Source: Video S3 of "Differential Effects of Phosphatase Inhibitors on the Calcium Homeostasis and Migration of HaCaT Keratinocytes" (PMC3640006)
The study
The authors scratch confluent cultures of HaCaT cells, a human keratinocyte line, as a wound model. They examine intracellular calcium and cell migration with and without two cell-permeable inhibitors of the protein phosphatases PP1 and PP2A, calyculin A and okadaic acid.

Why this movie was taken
It is the calyculin A member of a set of three time-lapse movies (untreated control, okadaic acid, calyculin A). The culture was scratched with a 10 µl pipette tip and filmed on an inverted microscope under warm-white LED light at 37°C and 5% CO2. It is a single greyscale transmitted-light view with no fluorescent marker. Photographs were taken every minute; the real time between the frames of this file is not certain, and no clock or scale bar is visible in the frames checked. The calyculin A images in the matching figure are given as 10× original magnification; the dose used elsewhere in the study is 10 nM.

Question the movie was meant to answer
In the presence of calyculin A, what happens to the scratched area, and to the position and shape of the cells beside it, over time?

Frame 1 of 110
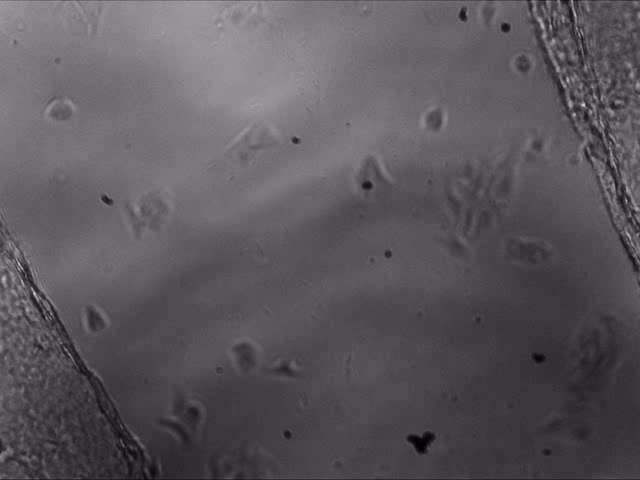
The HaCaT keratinocytes form a confluent epithelial sheet, bound by cadherin junctions and desmosomes to one another and by integrins to the dish, and the scratch has just split it in two. Normally, cells at such a free edge sense the injury partly through a calcium rise, extend actin-driven lamellipodia, and pull their followers forward until the two fronts meet. Crawling requires myosin and adhesions to cycle between phosphorylated and dephosphorylated states. PP1 and PP2A carry out much of the dephosphorylation, PP1 acting on myosin light chain as part of myosin phosphatase. Calyculin A blocks both, so the test is whether the sheet still advances, stalls, or contracts and rounds up.

At this point the wound is wide open. The two dense sheets face each other across the gap, their margins sharp and nearly straight, with no broad lamellipodia resolved. Each margin carries a thick, ridged band, probably cells compressed or folded back by the tip, though early contraction of the edge could look similar. Scattered rounded or angular cells and small ragged patches remain in the gap; they are probably survivors and remnants of the scratch. A single frame cannot show whether the drug has already acted, so this is the baseline.

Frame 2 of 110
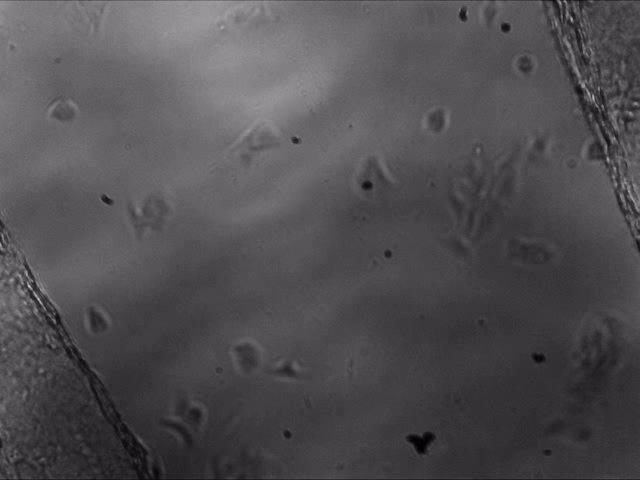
The right-hand sheet is pulling back, widening the wound instead of closing it. Its free margin has withdrawn from the gap by much more than the slight shift shared by the isolated cells, so this is real retraction rather than drift of the field. The loose strip outside the main ridge has drawn in, leaving a narrower, tighter band, and a rounded cell now protrudes where the margin passed it, probably a cell left behind or only partly attached.

An epithelial sheet is under actomyosin tension shared through its junctions, so a rim that the tip has loosened from the dish can recoil quickly. Calyculin A could add to this by keeping myosin light chain phosphorylated, but one step without the control cannot separate drug from recoil. The opposite margin has barely moved and the isolated cells keep their shapes, which favours a local loss of anchorage over uniform contraction so far. No lamellipodia are resolved.

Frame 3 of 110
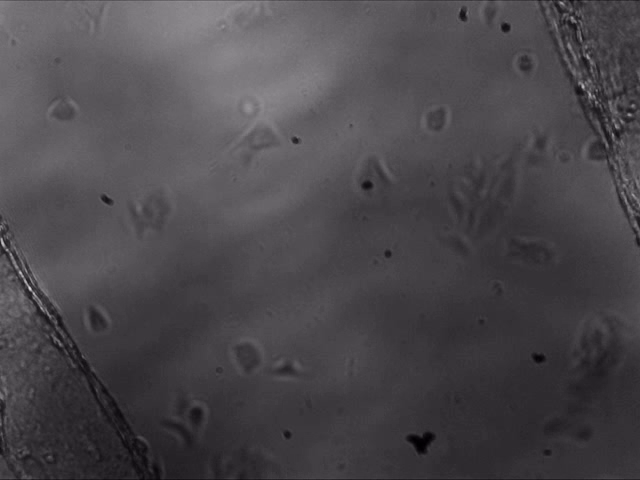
The free margins have almost stopped moving, and the change is now within the sheets. The right-hand margin has barely shifted after its earlier withdrawal, as expected if much of that step was quick recoil. Behind both margins the fine granular texture of the keratinocyte layer has become smoother, the edge bands look broader and more distinctly stranded, and a dark line has become clearer deep in the left-hand sheet.

The isolated cells stay about as sharp as before, so a focus shift of the whole field is unlikely. The sheets are probably tightening, folding or lifting slightly, with the line an early fold or tear. Sustained myosin phosphorylation under calyculin A could cause this by raising tension across cells linked by junctions, but tension alone could too. The isolated cells have not visibly rounded or crawled. The blurred sphere newly beside the triangular cell is probably a floating cell or debris, not a daughter cell.

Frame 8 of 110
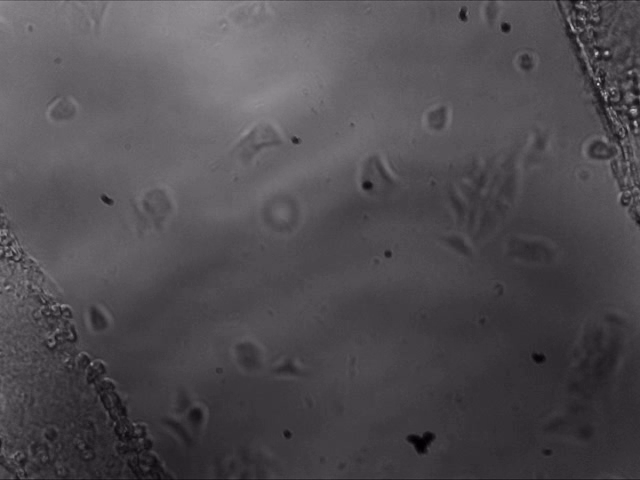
The left-hand wound edge is coming apart as a cable-like band and partly settling outward. Its taut, stranded ridge has broken into short chains and clusters of small rounded cells, mostly in the first few frames and then more slowly. Along the upper stretch, a thin, smooth rim now lies slightly beyond the old line. The ridge was therefore probably a folded or compressed margin now unrolling, so my earlier reading of tightening no longer fits this side. The rim could be an early lamella or simply unfolded sheet.

The right-hand margin has instead withdrawn further along its upper part, leaving the neighbouring rounded cell clear of the sheet, and beads are appearing behind it too. Cells mangled by the tip may be rounding as junctions fail; sustained phosphorylation under calyculin A, by raising myosin contractility and weakening keratin and adhesions, could do the same. The isolated cells still hold their shapes and positions, which favours local damage over a uniform drug effect so far.

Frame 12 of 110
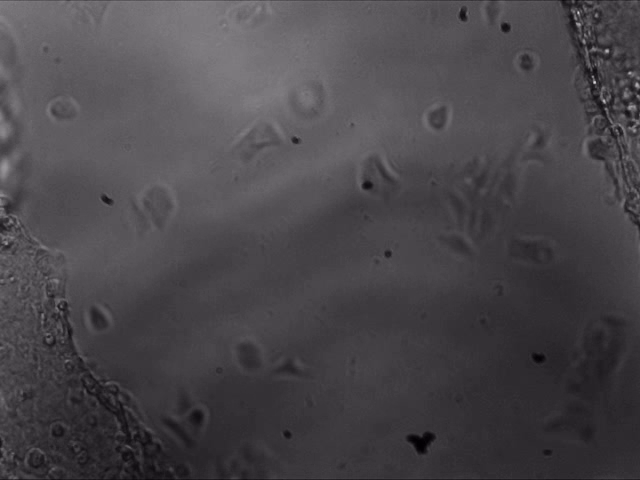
Both sheets are now letting their edges out rather than tightening. On the left, a blunt lobe bulges into the gap in the first two frames, then slows and gains a faint, thin border. The beaded row below it flattens into a finer margin, partly displaced outward. On the right, low lobes spread beyond the main ridge and reach the rounded cell that had been left clear. Such abrupt, patchy movement suits a folded rim unrolling and resettling better than steady crawling, though the thin borders could be early lamellae.

The beads' quick loss weakens my earlier reading of lasting cell rounding; many were probably folds, blebs or loosely held cells. A thick, out-of-focus mass has also appeared above the left-hand sheet, perhaps a peeling flap or a drifting clump. The blurred sphere has travelled past the triangular cell, confirming that it floats. The isolated cells have barely moved, so there is still no clear uniform contraction attributable to calyculin A.

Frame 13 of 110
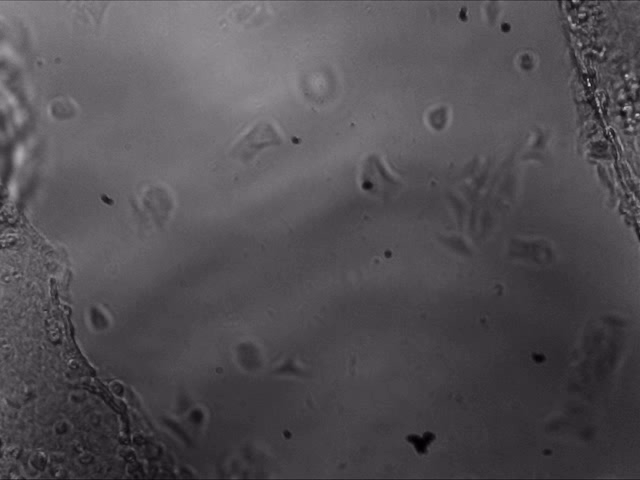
The upper part of the left-hand sheet is probably peeling off the dish. The thick, out-of-focus mass there has become bulkier, reaches further into the gap and now meets the corner of the attached sheet, where the keratinocytes have turned coarse. That favours a lifting flap over the drifting clump I offered as an alternative, though a clump pressed against the edge is still possible.

Below it, the beaded row has given way to a continuous dark cord with thin sheet outside it, so the margin is creasing again rather than simply flattening, as I suggested. The blunt lobe has gained very little ground. On the right, the sheet looks coarser and its low border sits slightly further out around the rounded cell.

Tension carried through intact junctions could lift a sheet whose integrin anchorage is failing. Calyculin A could promote both, but scratch damage could suffice. The isolated cells neither round nor crawl.

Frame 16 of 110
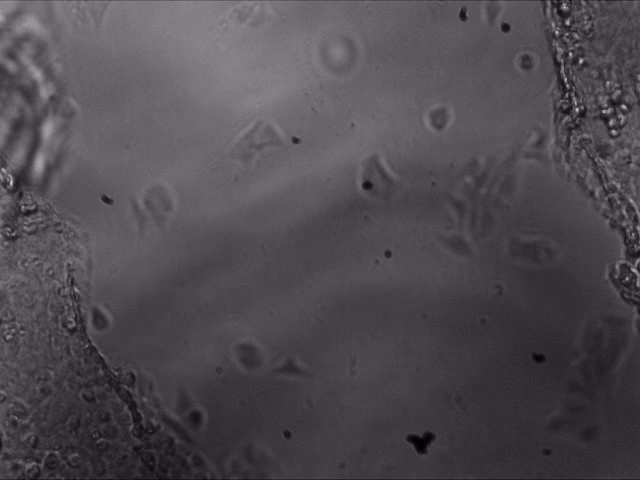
Both keratinocyte sheets are now sliding into the wound as connected layers. On each side the cords, beads and margin shift together by a good fraction of a cell width over these few frames, while the isolated cells stay put, so this is not drift of the field. This weakens my earlier reading of a rim merely unrolling, because structures behind the edge travel too. The left-hand margin now meets the teardrop-shaped cell, and a clump of rounded cells has come into view along the lower right-hand edge.

The thick flap keeps advancing over the round cell in front of it without pushing it aside, so it must lie above the dish. Coarse wrinkles grow where it meets the attached sheet, as expected if poorly anchored tissue buckles.

Intact junctions would let the layer move as one. Loosened sheets releasing or redistributing tension probably explain this better than lamellipodial crawling, but the uncertain frame interval leaves collective migration possible. A calyculin A effect cannot yet be separated from scratch damage.

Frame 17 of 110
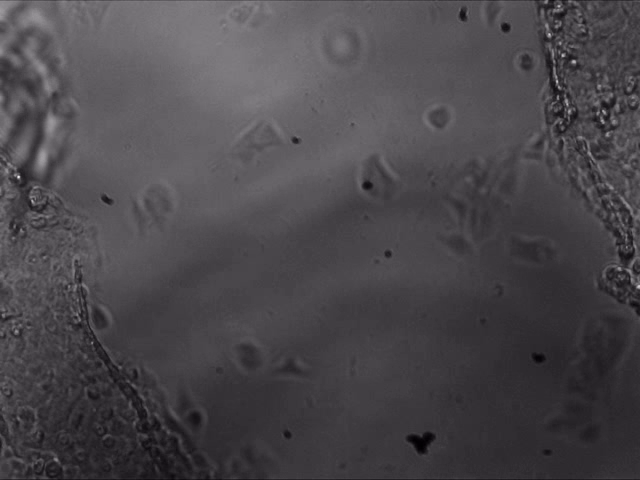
Both keratinocyte sheets take another step into the wound, at a similar pace on each side. Cords, margin and cell clusters behind the edge move together by roughly a quarter of a cell width, while the isolated cells stay put. The left-hand margin now presses against the teardrop-shaped cell, and the right-hand one draws closer to the single cells in front of it.

The thick flap hardly moves, although the attached corner beside it advances. The flap is therefore probably not pulling the sheet forward, and its own loosening is a separate process. On the left, the beaded line tightens into a more continuous cord that travels with the sheet, so it is probably a fold carried along.

Steady, two-sided progress makes collective migration more plausible than I allowed, with a thin border ahead of the cord as a possible lamella. At one minute per frame this would be too fast for typical keratinocyte crawling; at longer intervals it would fit. Calyculin A has not visibly arrested the sheets or rounded the isolated cells.

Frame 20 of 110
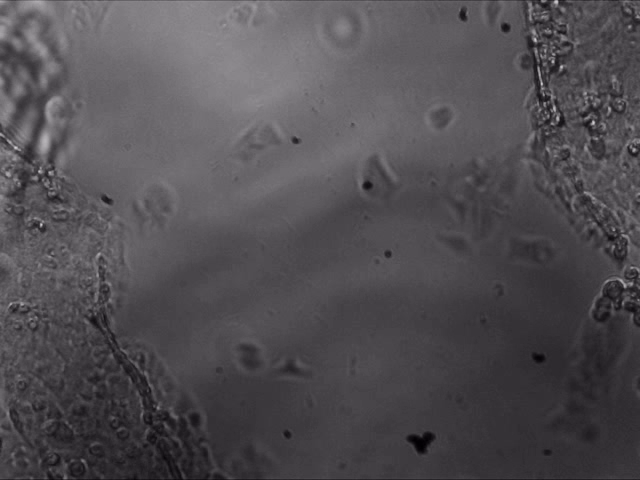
Both keratinocyte sheets keep advancing, the left one slightly faster, and collective migration is now the better explanation. The left-hand cord moves at a nearly constant pace, by most of a cell width overall, and clusters behind it travel the same way. Elastic recoil or an unrolling rim should slow as tension dissipates. Lower on that side the margin gains more than the cord, leaving a wider apron of thin, cell-textured sheet ahead of it. Leading cells are probably spreading there, though no clear lamellipodia are resolved.

The left-hand cord passes right across the teardrop-shaped cell, which ends up behind it in its original place. The sheet has therefore slid past this attached cell, probably over it, rather than pushing it ahead or carrying it along as a new member. The right-hand margin now meets its neighbouring round cell.

Meanwhile the right-hand clump rearranges into distinct, rounded cells, probably loosely held. The flap stays put, but a smooth sphere stands out at its border, perhaps a rounding cell or bleb. Calyculin A could contribute to this rounding, but it has evidently not stopped the sheets.

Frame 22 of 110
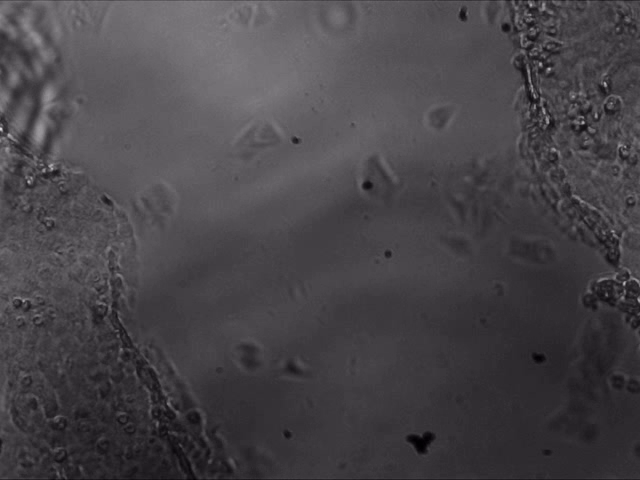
The keratinocyte sheets keep closing the wound as connected layers, and the upper left-hand edge now looks more like spreading epithelium. Over both steps its cord, margin and nearby cell clusters advance together. Its blunt lobe becomes a smooth, convex front with a crisp thin border, and pale sheet extends past the bright beads at the corner. These are probably broad lamellae, although ruffling is not resolved. The right-hand margin moves in at a similar pace, and the small round cell near its upper end now lies against it.

One isolated cell between the sheets changes from nearly round to teardrop-shaped, pointing toward the right-hand sheet. It is probably protruding or spreading, so at least this cell is not frozen or contracting under calyculin A.

The lower right-hand clump packs more tightly, perhaps by adhesion or compression from the moving sheet. The smooth sphere beside the flap fades as its surroundings blur, so its loss could be defocus, bleb retraction or displacement.

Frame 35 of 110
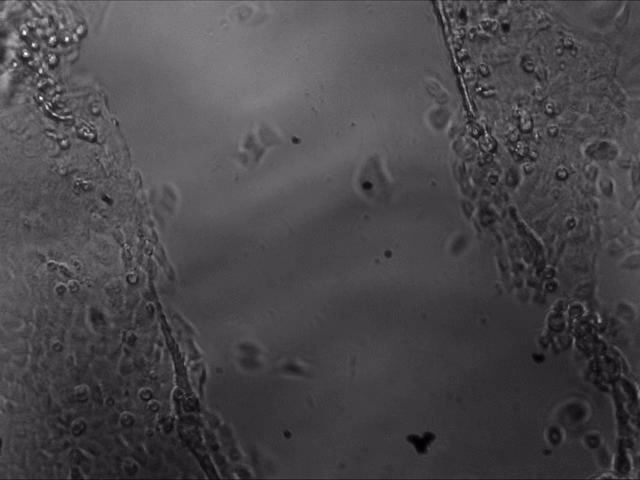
Both keratinocyte sheets advance by several cell widths, strengthening the case for collective migration. The right-hand sheet now moves faster, reversing the earlier difference, and reaches the teardrop-shaped cell while its front takes over the neighbouring remnant patch. Elongated cells form a fringe ahead of the cords. At the upper end of the left-hand cord, the ridge loosens into separate cells, so compacted edge cells are probably spreading outward. The upper right-hand cord instead becomes straighter, probably a fold or actomyosin-rich rim under tension.

Beside the flap, thin epithelium steadily fills the notch in the left-hand front. The blurred flap gives way to sharply focused, rounded cells, so I would correct my peeling account: this tissue has probably settled or collapsed into a clump rather than continuing to lift. Rounding from damage or calyculin A remains possible.

The triangular cell resolves into two adjoining bodies with a border between them: one stays flat while the other compacts and becomes lobed. It is therefore probably a pair of cells, which reshape without travelling far while the joined sheets cover ground. At this stage the drug has not blocked closure; whether it slows it requires the control.

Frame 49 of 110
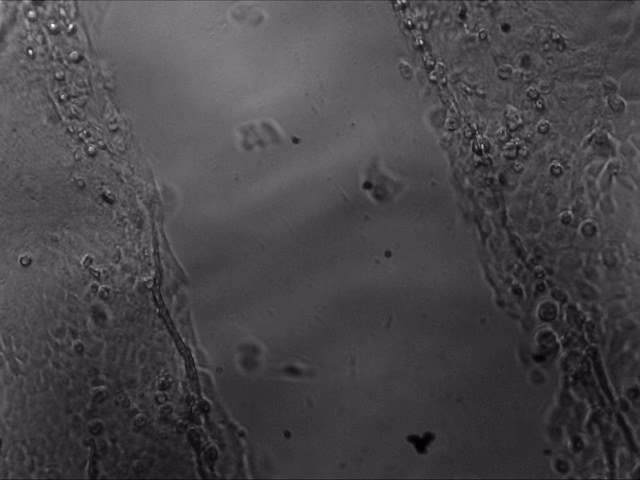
The keratinocyte sheets keep closing the wound, but more slowly and unevenly. The upper and middle right-hand front gains two to three cell widths by about frame 43, taking in the rounded cell ahead of it, then nearly stalls, while the lower front keeps filling in. On the left, the upper front gains most and now touches its neighbouring isolated cell; the middle margin barely moves.

The straight upper right-hand cord breaks into a beaded, looser strip as the edge moves out. That favours a compacted fold giving way over the lasting tensed rim I suggested. The left-hand cord instead lengthens upward beside a smoother margin, so tissue there is probably being drawn taut or creased. The upper left-hand clump thins into a string of rounded cells along the sheet, consistent with loosening rather than peeling.

In the isolated pair, the lobed member changes outline repeatedly, probably by blebbing or contraction, while its flat neighbour stays put until both look blocky. The cell between the fronts also reshapes without travelling far. Slower progress could reflect calyculin A, wound geometry or an uneven frame interval.

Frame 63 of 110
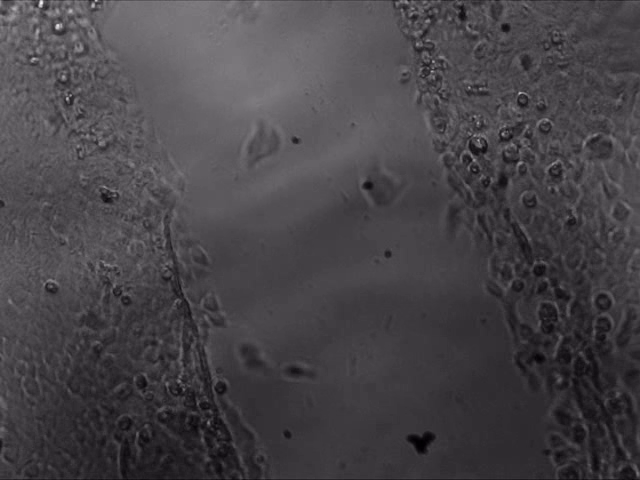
The left-hand keratinocyte sheet keeps creeping inward by roughly a cell width, while most of the right-hand sheet has stopped, and both fronts loosen into individual leading cells. On the left, the smooth margin beside the cord opens into separate angular cells that project into the gap, while the upper front takes in its neighbouring isolated cell. On the right, cells fill the recess between the middle and lower front, and the thick lower cord gives way to rounded cells and thinner strands. Compacted edge tissue is probably being redistributed as its junctions rearrange, rather than acting as a stable contractile cable.

The blocky isolated pair gradually takes on one smooth, pointed outline, but a line between its two bodies persists. The cells have probably respread against each other after blebbing or contracting, so adhesion and actin remodelling still work under calyculin A. A large rounded cell at the right-hand edge now looks double-lobed because a smaller neighbour has come up against it; overlap fits better than division. Rounding stays confined to the damaged edges and scattered cells, so partial drug toxicity cannot be separated from scratch injury.

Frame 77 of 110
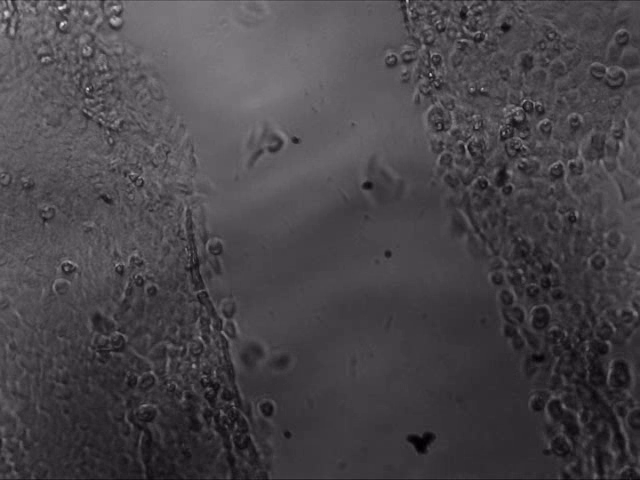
Cell rounding is now spreading through the keratinocyte sheets while their advance becomes lopsided. The left-hand sheet and its cord still move in by one to two cell widths, but most of the right-hand front has stalled. One angular leader beside the left-hand cord rounds by about frame 68, flattens again near frame 74, then rounds once more at the end, so its rounding is reversible. Cells along the right-hand front also become compact. Lower on the left, the thin apron has nearly gone because the cord has caught up with a margin that barely moved.

Rounded cells also multiply behind both fronts, most on the right, and a few bulge from its upper edge, so rounding is no longer confined to damaged edges and scattered cells, as I noted earlier. One enlarged cell deep in the right-hand sheet becomes a smooth sphere near the end. In the isolated pair, one member abruptly rounds while the other stays flat beside it.

Sustained myosin and keratin phosphorylation under calyculin A could raise contractility and weaken adhesions, giving this pattern. Mitotic rounding, light stress or dying cells could contribute; the control is needed to separate them.

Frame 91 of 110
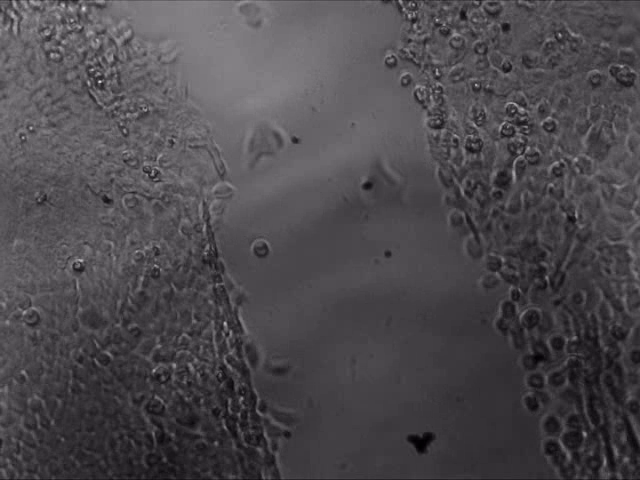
The two keratinocyte sheets now behave differently: the left still moves as an epithelium, while the right-hand front is breaking into rounded cells. On the left, the cord advances by about one cell width and the upper margin by up to two, and lower leaders extend fan-like protrusions. One rounded leader gradually separates from this edge and moves ahead alone, so its junctions have evidently failed. It may be crawling, or loosely attached and pushed.

The right-hand front gains little. Its lower edge becomes a chain of spaced, rounded cells, with long strands parallel to the wound behind them, probably folds or stretched cells carrying tension. Deep in that sheet, the enlarged spherical cell stays round until about frame 86, then shrinks into lumpy, irregular bodies. Blebbing or death fits this better than clean division into two daughters, though a failed division is possible. Excess myosin phosphorylation under calyculin A, with weakened junctions and adhesions, would favour this pattern, but scratch damage could too.

In the isolated pair, the rounded member constricts into two unequal parts near frame 82, by blebbing or perhaps division, then flattens beside its neighbour within a few frames. I would therefore qualify my account of spreading rounding: some of it is reversible, so it does not by itself indicate cell death or lasting loss of adhesion.

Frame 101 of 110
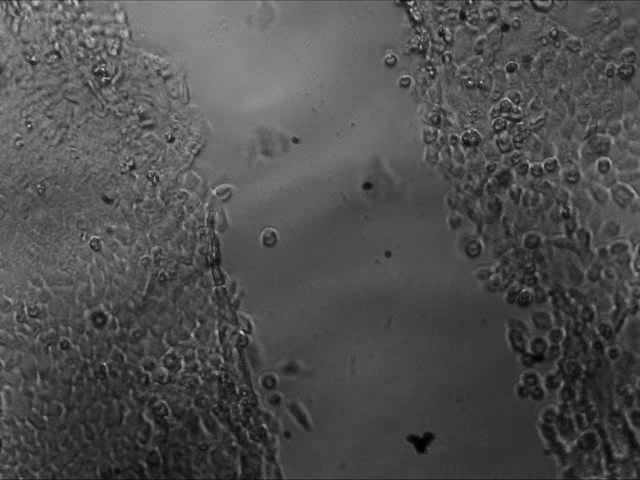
The wound is now barely closing, as both fronts trade forward movement for cell rounding and separation. The left-hand cord hardly moves, and the upper margin gains a little ground as its long leader shortens early and a smoother lobe forms. The leader that had moved ahead now merely drifts beside the edge. Lower down, the fan-like leaders give way to a separate spindle and rounded cells, so my view that the left moves as one epithelium no longer fits its lower edge.

On the right, an edge cell rounds up and stays, clusters rearrange, and a notch opens between them late, so cell-cell cohesion is probably failing there. Persistent phosphorylation under calyculin A could do this by raising myosin contractility and loosening adhesions, though scratch damage remains possible. One enlarged cell in the right-hand sheet rounds into a banded body near frame 99, then regains an angular outline by frame 101. Such brief rounding suits a pulse of contraction better than mitosis, which normally stays rounded until division.

The flat isolated cells persist but look fainter, from flattening or defocus.

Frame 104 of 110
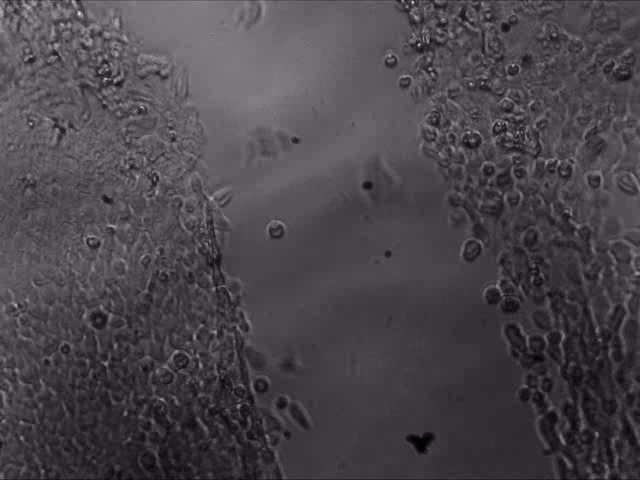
The wound stays essentially open, because edge cells are rearranging without carrying their sheets forward. The left-hand cord and upper margin gain almost nothing. The lone rounded cell ahead of them moves a fraction of its diameter further into the gap, while below it one rounded cell slips back toward the sheet as its neighbour moves away, so movement is uncoordinated where junctions have loosened.

On the right, an angular edge cell rounds up early beside another rounded cell. By the end only one larger, oval cell is clear there; the second has overlapped it or left. The notch nearly closes as rounded and elongated cells shift into it, then reopens, so I would qualify my cohesion-failure reading: these contacts are labile rather than simply breaking. High actomyosin contractility with weak adhesion under calyculin A could explain this, but scratch damage still could too.

The enlarged banded cell rounds up again, then becomes lens-shaped by the end, still undivided. Repeated contraction and relaxation fits this better than steady mitotic rounding. The flat isolated cells look clearer again, so their fading was probably defocus.

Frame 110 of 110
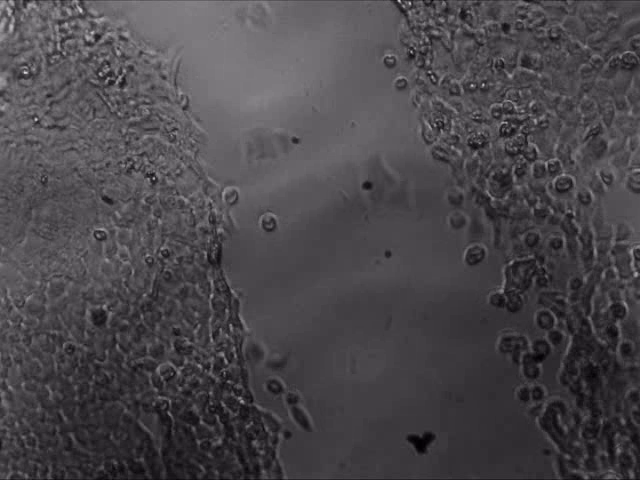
The right-hand sheet is contracting and pulling apart behind its front, so the movie ends with the wound still open. At mid-front, a loose patch of cells progressively gathers into a compact, sharply bordered mass, mostly in the last three frames. Below it, the long strands draw back and merge into denser tissue, leaving rounded cells outside and a clearing between them. My labile-contact reading therefore no longer suffices here: cohesion is probably failing as contracting cells pull on weak junctions and adhesions.

The left-hand sheet largely holds its line. The pointed cell at its upper cord rounds up, the lone cell ahead slips slightly back toward the sheet, and a rounded cell lower down moves out to join the spindle, so single cells still shift without collective advance.

Sustained phosphorylation under calyculin A, raising myosin contractility and loosening keratin and adhesions, would explain early closure giving way to rounding and retraction. Scratch damage or light stress could contribute; only the control can separate them.

